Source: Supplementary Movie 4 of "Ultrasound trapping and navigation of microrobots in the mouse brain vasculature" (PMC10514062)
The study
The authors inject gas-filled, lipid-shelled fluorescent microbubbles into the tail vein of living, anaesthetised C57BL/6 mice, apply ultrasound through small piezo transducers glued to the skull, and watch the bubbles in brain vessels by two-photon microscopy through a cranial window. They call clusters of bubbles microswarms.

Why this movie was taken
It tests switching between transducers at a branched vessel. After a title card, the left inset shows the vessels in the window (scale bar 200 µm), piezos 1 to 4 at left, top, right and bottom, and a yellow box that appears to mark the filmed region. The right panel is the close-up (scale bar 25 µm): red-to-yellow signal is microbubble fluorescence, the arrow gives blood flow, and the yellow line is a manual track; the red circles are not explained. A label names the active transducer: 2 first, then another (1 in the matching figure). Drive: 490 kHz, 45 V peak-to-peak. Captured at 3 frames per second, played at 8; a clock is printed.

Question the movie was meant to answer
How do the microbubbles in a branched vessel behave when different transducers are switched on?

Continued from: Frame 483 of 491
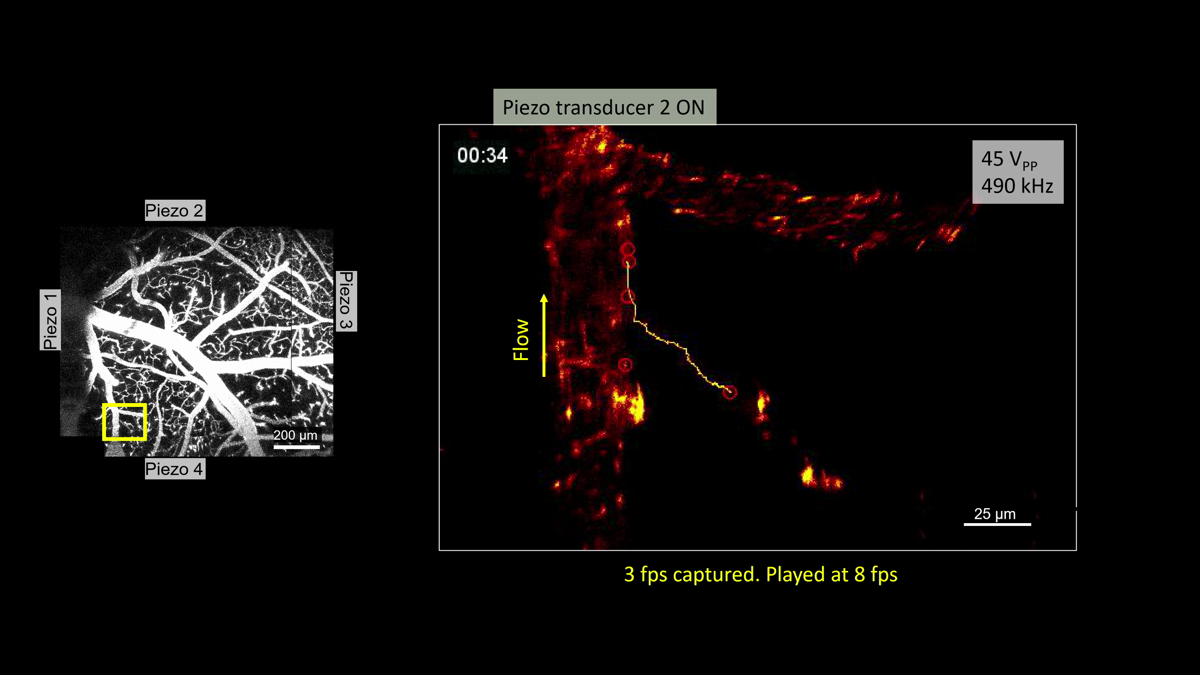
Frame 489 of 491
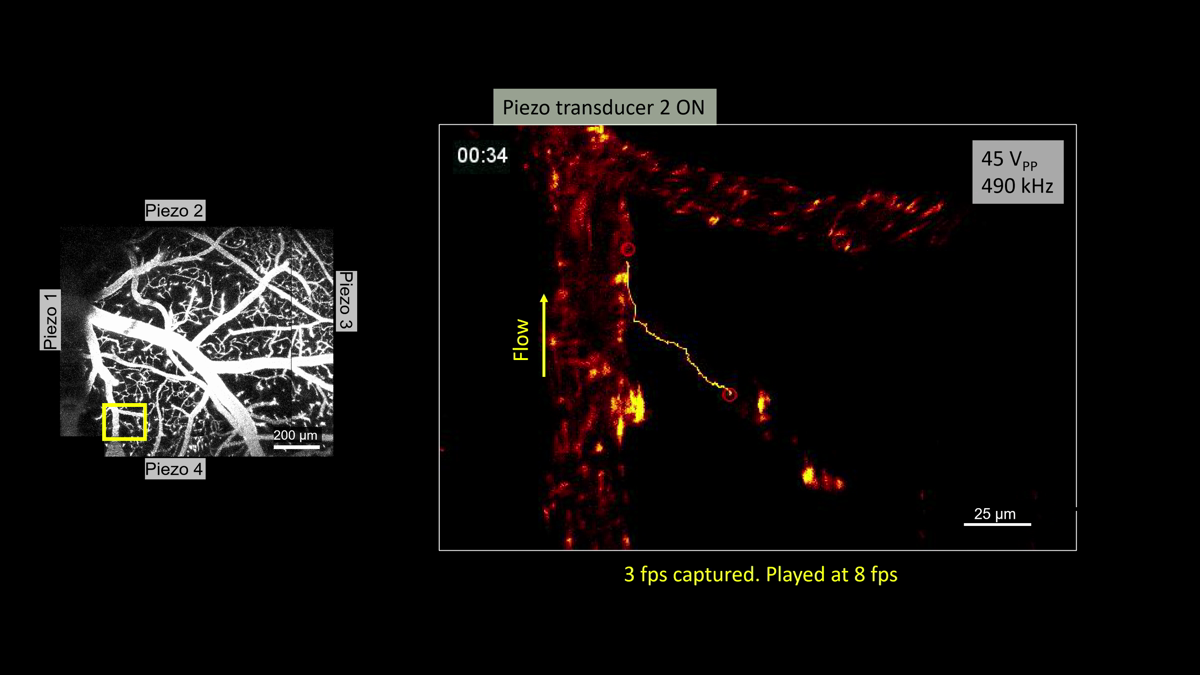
The trunk wall still exchanges its bubbles from one capture to the next under transducer 2. The marks below the junction first shift to crowd the branch mouth, then only one remains about 11 µm downstream of a compact bright clump, with a thin line of spots trailing upstream toward the large body. No spot can be followed, so slow near-wall transport and brief acoustic capture remain equally possible. Fluorescence stays on the large body's lumen side through these captures and now forms a short upstream tail, perhaps bubbles slowing or attracted there.

In the branch, the leader is stationary and the follower stays undetected, so only the leader's near-stall is directly supported.

With the movie almost over, the tracked object has covered roughly 65–70 µm in about 36 s (the printed clock has stayed at 34 through the last captures), about 2 µm/s: along the trunk wall against the labelled flow, then into the branch. Its first leg matched the direction of the whole trunk population, and its second that of resolved bubbles farther along the capillary. Acoustic drive could explain both legs, and so could blood moving slowly from the junction into the trunk and its branch. Transducer 2 is still on, and without a visible switch, redirection by another transducer is not demonstrated here.

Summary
Blood pressure drives plasma, red cells and bubbles through the cortical vessels; ultrasound can make gas bubbles attract one another and push them. In the inset the trunk, about 30 µm wide, runs toward a larger vessel, so with the labelled flow it is probably a venule and the side vessel a tributary. Under transducer 2 the trunk's whole bubble population moved the other way, from the junction toward the large wall body: about 25 µm/s at first, near 60 µm/s by 10–14 s, then too fast to follow between captures. Motion was slower at the walls than in the middle during the first seconds. Patches beside the junction (about 1–4, 7 and 10 s) were batches entering the trunk and moving on; none became a lasting swarm. Bubbles then thinned from the mid-lumen while the side-vessel wall stayed lined to about 20 s, and after 31 s they edged the opposite wall too.

One faint tracked object moved about 22 µm along the trunk wall by 3–4 s, then about 45 µm outward through a small branch, with pauses; a second mark followed for much of that route. Resolved capillary bubbles ahead crept outward too, about 13 µm in all, past one bright body that stayed fixed. The large trunk body also stayed fixed.

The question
This movie answers the question partly. With transducer 2 on, trunk bubbles and the tracked object both travel against the flow arrow, and the object then enters a branch (frames 78–126, continued to 489). Ultrasound has driven single bubbles upstream in zebrafish vessels (PMC8956268), so acoustic drive is plausible. Three things leave doubt: the whole lumen moves with the middle fastest, as flowing blood would; it accelerates under an unchanged drive label; and capillary bubbles already move outward in the first seconds. Blood running slowly opposite to the arrow, at about a hundredth of usual venule speed at first (PMC10362155), would explain all three, although bubbles might also drag plasma. Only one unlabelled image precedes transducer 2, so there is no recording without sound for comparison. The label reads transducer 2 to the last frame, so switching and redirection are not shown.

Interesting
1. The trunk's bubbles all moved against the labelled flow and sped up. I am confident of the direction over the first 13–14 s and unsure of the cause. Labelling plasma and red cells while ultrasound is switched on and off would show whether blood moves with the bubbles.

2. The branch objects paused and restarted together, about 9–14 µm apart (14–34 s), while bubbles farther along kept creeping. Local wall contact, passing cells or fluctuating acoustic force could hold the pair without stopping the capillary. I am moderately sure of the shared motion, unsure of the cause. Faster volumetric imaging with a plasma dye would test these.

3. Two bright bodies, one at the trunk wall and one in the capillary, stayed fixed for more than 30 s while bubbles moved past; both were visible before the transducer label appeared. They may be adherent clusters, clusters taken up by phagocytes, or bubbles lodged at a narrow point. I am confident they are fixed, not why. Leukocyte and endothelial labels, with z-stacks before and after sound, would test this.

